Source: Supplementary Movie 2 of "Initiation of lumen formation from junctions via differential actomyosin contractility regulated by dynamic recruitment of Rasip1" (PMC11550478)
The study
The authors film blood vessel formation in living, anaesthetised zebrafish embryos to ask how endothelial cells separate junctional proteins from apical (lumen-facing) surfaces when a new lumen forms. Their model is the dorsal longitudinal anastomotic vessel (DLAV), built where tip cells of neighbouring sprouts meet.

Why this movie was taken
It is part of the basic description of junctions during DLAV formation, with no mutant or drug treatment mentioned. Two reporters are shown in one merged panel: Cdh5-Venus (cyan), the endothelial adherens junction protein VE-cadherin, and ZO1-tdTomato (red), a knock-in reporter for the junctional protein ZO-1 (tjp1a). Where both are bright, the overlay looks whitish. Confocal imaging starts at about 30 hours post-fertilization. The printed clock runs from 00:00 to 34:04, read here as minutes:seconds (the unit is not printed). The file has about 15 distinct images. No scale bar is visible in the frames supplied.

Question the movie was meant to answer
How are the two junctional proteins distributed at endothelial cell-cell contact sites, does this change over time, and do the two behave alike or differently?

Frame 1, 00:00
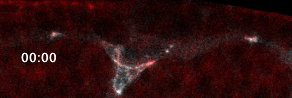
The dorsal longitudinal anastomotic vessel forms when tip cells leading neighbouring intersegmental sprouts meet along the dorsal trunk and adhere. In earlier work on this vessel, a contact typically starts as a small patch containing VE-cadherin and ZO-1, then opens into a ring as junctional proteins clear from its centre and the cleared membrane becomes apical, facing a new lumen pocket. VE-cadherin holds the cells together through its extracellular domain, while ZO-1 is a cytoplasmic scaffold that links junction complexes to actin. Filming both asks whether adhesion receptor and scaffold are sorted together.

The vessel is now caught with contacts at apparently different stages. On either side of the central sprout, faint endothelial processes run along the future vessel and carry a compact patch where both reporters coincide, probably young tip-cell contacts not yet resolved into rings. At the top of the sprout, where it branches both ways, the cells already share longer, line-like junctions. The proteins do not match everywhere: ZO-1 dominates one stretch along a branch, whereas VE-cadherin is also spread in speckles through the sprout below, perhaps as non-junctional surface or vesicular protein. No cleared, lumen-facing membrane can be identified with confidence yet.

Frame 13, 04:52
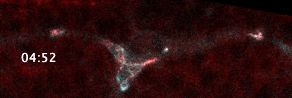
The young tip-cell contacts are growing and gathering junctional protein over these few minutes, while the vessel's overall layout stays the same. Summed ZO-1 signal rises roughly 1.5- to 2-fold in both contacts and VE-cadherin rises less, as if scaffold were still being recruited to adhesions that already hold cadherin; a shift into better focus could add to this. Both contacts also change shape: the left one stretches along the vessel, with ZO-1 stronger at one end and VE-cadherin trailing toward the other, while the right one becomes forked and uneven. Neither has a clear hollow centre, so they are probably still patches, perhaps reshaped by actin forces and cell movement.

The ZO-1-dominated stretch of the right branch keeps its bias, so this mismatch is more than flicker; scaffold can evidently be enriched where VE-cadherin is comparatively sparse. The opposite bias appears at the base of the sprout, where a compact spot carrying both proteins becomes richer in VE-cadherin, then a small ring with a dim middle. That ring could be a tiny junctional loop, but its weak ZO-1 makes a vesicle or curved membrane equally plausible, so it is not yet evidence of a lumen.

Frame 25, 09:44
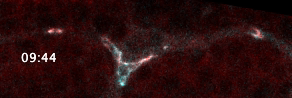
The lateral tip-cell contacts now look as if they are starting to open from patches into rings. The left contact's compact mass first becomes lobed and then resolves into two foci carrying both proteins, with a dimmer gap between them. The right contact curves into a hook around a dim pocket. Clearing protein from the centre toward the rim would produce these shapes, and VE-cadherin and ZO-1 seem to move together. Neither outline is closed, though, so a tilted or fragmenting patch is still possible, and no lumen is shown.

The central sprout's junctional network is already shrinking: its base has climbed toward the branch point, cutting the distance between them by about a fifth since the start, while junctions along both branches sharpen into more continuous lines. The ZO-1-rich stretch gains relative VE-cadherin signal, so its mismatch is partly transient; perhaps cadherin is joining a scaffold-rich junction. At the sprout base, the small VE-cadherin ring collapses within minutes into a bright spot that stays poor in ZO-1, which weakens its reading as a growing junctional loop.

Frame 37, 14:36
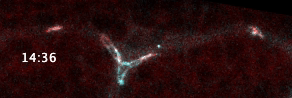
The opening of the lateral tip-cell contacts has gone into reverse. The left contact's two foci rejoin into a continuous, narrower oblique bar, and the right contact's hook fills in to an uneven, elongated patch. In related wild-type DLAV recordings, the first contact often forms immature junctional rings that constrict and collapse before a stable luminal pocket appears (PMC11564304), so a failed first opening is a real possibility here. Since neither outline ever closed, fluctuating protein clusters or a tilting contact remain as likely. VE-cadherin and ZO-1 still largely share both contacts.

In the central sprout, VE-cadherin resolves from speckles into clearer lines bordering a narrowing, dim triangle. These could be junctions around the interface between the tip cell and the stalk cell behind it, perhaps with a cleared face, or simply the sprout's outer membrane; without an apical or lumen marker they cannot be told apart. The two proteins now show a spatial bias: VE-cadherin dominates the triangle and its base, while ZO-1 is relatively stronger toward the outer ends of the branches.

Beyond the right branch, a faint mixed spot becomes compact and VE-cadherin-rich as it drifts steadily toward the sprout, possibly a vesicle or a small contact being pulled inward.

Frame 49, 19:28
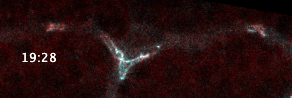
Both lateral tip-cell contacts are spreading again, and this time the change builds through the interval. The left contact's compact bar broadens into a fainter, lobed, longer patch, as if similar protein were spread over more membrane. The right contact opens into an arch with two limbs around a dim gap, VE-cadherin relatively stronger on the lower limb and ZO-1 on the upper. This revives centre-to-rim clearing as a possibility, but neither outline is closed and the earlier gaps refilled.

In the central sprout, VE-cadherin first thickens along the left branch near the branch point, then separates into two strands around a small dim centre. This may be a junctional loop opening, though seen only at the end; folded or overlapping junctions could look alike.

The VE-cadherin spot beyond the right branch has stopped drifting inward, and a faint junctional line now reaches toward it. That favours a small contact at the junction's end over a free vesicle.

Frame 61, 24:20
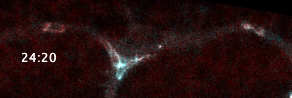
The left tip-cell contact has now opened into a nearly closed, elongated ring, the clearest patch-to-ring conversion so far. Its broadened patch first spreads further, then resolves into a rim around a centre dimmer in both proteins, with the dip slightly deeper for ZO-1 than for VE-cadherin. Summed signal of both proteins in the contact does not fall as the centre dims, which fits spreading and movement to the rim better than simple loss from the centre, though replacement by new protein cannot be excluded. The rim's ZO-1 bias is not new: the contact already carried it as a patch. The cleared membrane is a candidate apical surface, but no lumen is shown.

The right contact does the opposite: its arch flattens into two foci joined by a thin bridge, so contacts in one vessel do not open in step.

In the central sprout, the small loop I proposed near the branch point does not persist. Both proteins gather there into a bright cluster, in about the same proportion as in the sprout as a whole, perhaps where several junctions converge or overlap.

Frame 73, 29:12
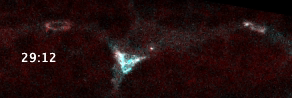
The left contact's ring is now at its clearest and stays open through the whole interval, unlike the earlier gaps that refilled. It lengthens modestly along the vessel, and signal near its centre falls to well below that of the rim, more deeply for ZO-1 than for VE-cadherin. A faint VE-cadherin haze along the whole endothelial process, probably surface protein outside junctions, may account for part of what remains inside. The rim keeps the ZO-1 bias it had as a patch. This strengthens the case for real junctional clearing, with cell movement perhaps stretching the ring along the vessel axis; a lumen is still not shown. The right contact condenses from two foci into a more continuous bar, without a convincing opening.

In the central sprout, the junctional network shortens from both branches while its base continues toward them, producing a compact, brighter triangle. VE-cadherin fills much of it as a mesh, and ZO-1 follows a similar mesh, strongest along the left edge and right branch. Actomyosin contraction or cell rearrangement could gather junctions this way; a tilting or folding cell face could also concentrate the signal.

The spot beyond the right branch resumes its inward movement, roughly in step with the retreating junction tip, which fits physical coupling but does not rule out a vesicle.

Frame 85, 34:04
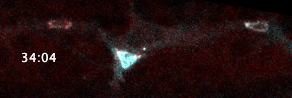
The two tip-cell contacts now go opposite ways: the right one opens into a ring while the left one begins to close. The right contact's bar first broadens into a mixed patch, then VE-cadherin and ZO-1 both thin out in the middle, leaving a nearly closed wedge with a bright focus at the end facing the sprout, about ten minutes after the left ring appeared. Its summed signal does not drop, so redistribution fits better than loss, but the open stage is seen only at the end.

The left ring shortens and narrows, both proteins become brighter at its two ends, and its centre refills. VE-cadherin returns first, while the centre is still poor in ZO-1, and by the end little contrast remains in either. Adhesion receptor and scaffold may thus be cleared less tightly together than they seemed, though tilt could blur so small a ring. Both contacts have passed from patch to ring, but the left ring is not shown to be stable; immature rings that collapse before a stable pocket forms are known from related wild-type recordings (PMC11564304).

In the central sprout, the triangle keeps compacting and VE-cadherin fills it almost completely; ZO-1 brightens with it and stays strongest at the upper corners. No cleared face is now visible, so gathered, overlapping or face-on membranes fit best, though an earlier dim face could have collapsed. The nearby spot, carrying both proteins, still moves inward with the retreating junction tip.

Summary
The DLAV forms as tip cells from neighbouring sprouts adhere at small contacts that must then be reorganised so a lumen can form between the cells. VE-cadherin binds the cells together, and ZO-1 links junction complexes to actin. In this movie, two such contacts flanking a central sprout start as compact patches carrying both proteins (00:00) and first gather more protein, ZO-1 more than VE-cadherin (04:52). They remodel unsteadily: apparent gaps at 09:44 refill by 14:36, and both patches spread by 19:28. The left contact opens into a nearly closed ring (24:20), clearest around 29:12, then narrows and largely refills by 34:04. The right contact condenses first and opens only at 34:04. Neither contact loses summed signal as its centre dims, which fits redistribution toward the rim better than simple removal, although replacement or stretching could contribute. Meanwhile the central sprout's junctions contract throughout: the base climbs toward the branch point from the start, and the branches shorten after 24:20, leaving a compact triangle bright in VE-cadherin. By position it may be the tip-stalk cell contact, since luminal pockets also form there (PMC11564304). No lumen or apical marker is shown, so the cleared centres are only candidate apical surfaces.

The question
The movie answers partly. At both lateral contacts, VE-cadherin and ZO-1 begin together in patches (00:00) and later share ring-shaped rims around centres poorer in both (left from 24:20, right at 34:04). Distribution therefore changes over time, and the two broadly behave alike. They are not identical. The left contact becomes ZO-1-rich as a patch and stays so as a ring; its centre retains more VE-cadherin than ZO-1 and refills with VE-cadherin first (31:38). In the central sprout ZO-1 dominates one branch early, while VE-cadherin dominates the triangle late. Two contacts, a merged panel, diffuse surface VE-cadherin and a right ring seen only at the end leave open whether one protein really clears first, and by what mechanism.

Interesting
First, contacts appear to open and close again: gaps refill after 09:44, and even the clear left ring refills by 34:04. Immature rings that constrict and collapse, with myosin enrichment, are reported in wild-type DLAVs (PMC11564304), so reversible clearing is plausible. Confidence is moderate, because tilting could mimic it. Faster volumetric imaging with an apical marker and a myosin reporter, and photoconvertible VE-cadherin to follow protein from centre to rim, would test it.

Second, VE-cadherin and ZO-1 differ in proportion between sites, and in the left contact the ZO-1 bias arises within the first seven minutes, long before the ring. Scaffold may be recruited after adhesion, perhaps where actin tension is higher. I am fairly sure of the mismatch but unsure of its cause. Separate-channel quantification from first contact, an actin or myosin reporter and laser cuts along the rim would test this.

Third, the sprout's junctions compact while a neighbouring spot moves inward with the retreating junction tip (24:20 to 34:04). Contraction or cell rearrangement could pull both. The movement is clear, but the coupling is a guess and cell-face folding is possible. Membrane labelling, mosaic cell labelling and acute myosin inhibition would distinguish these.

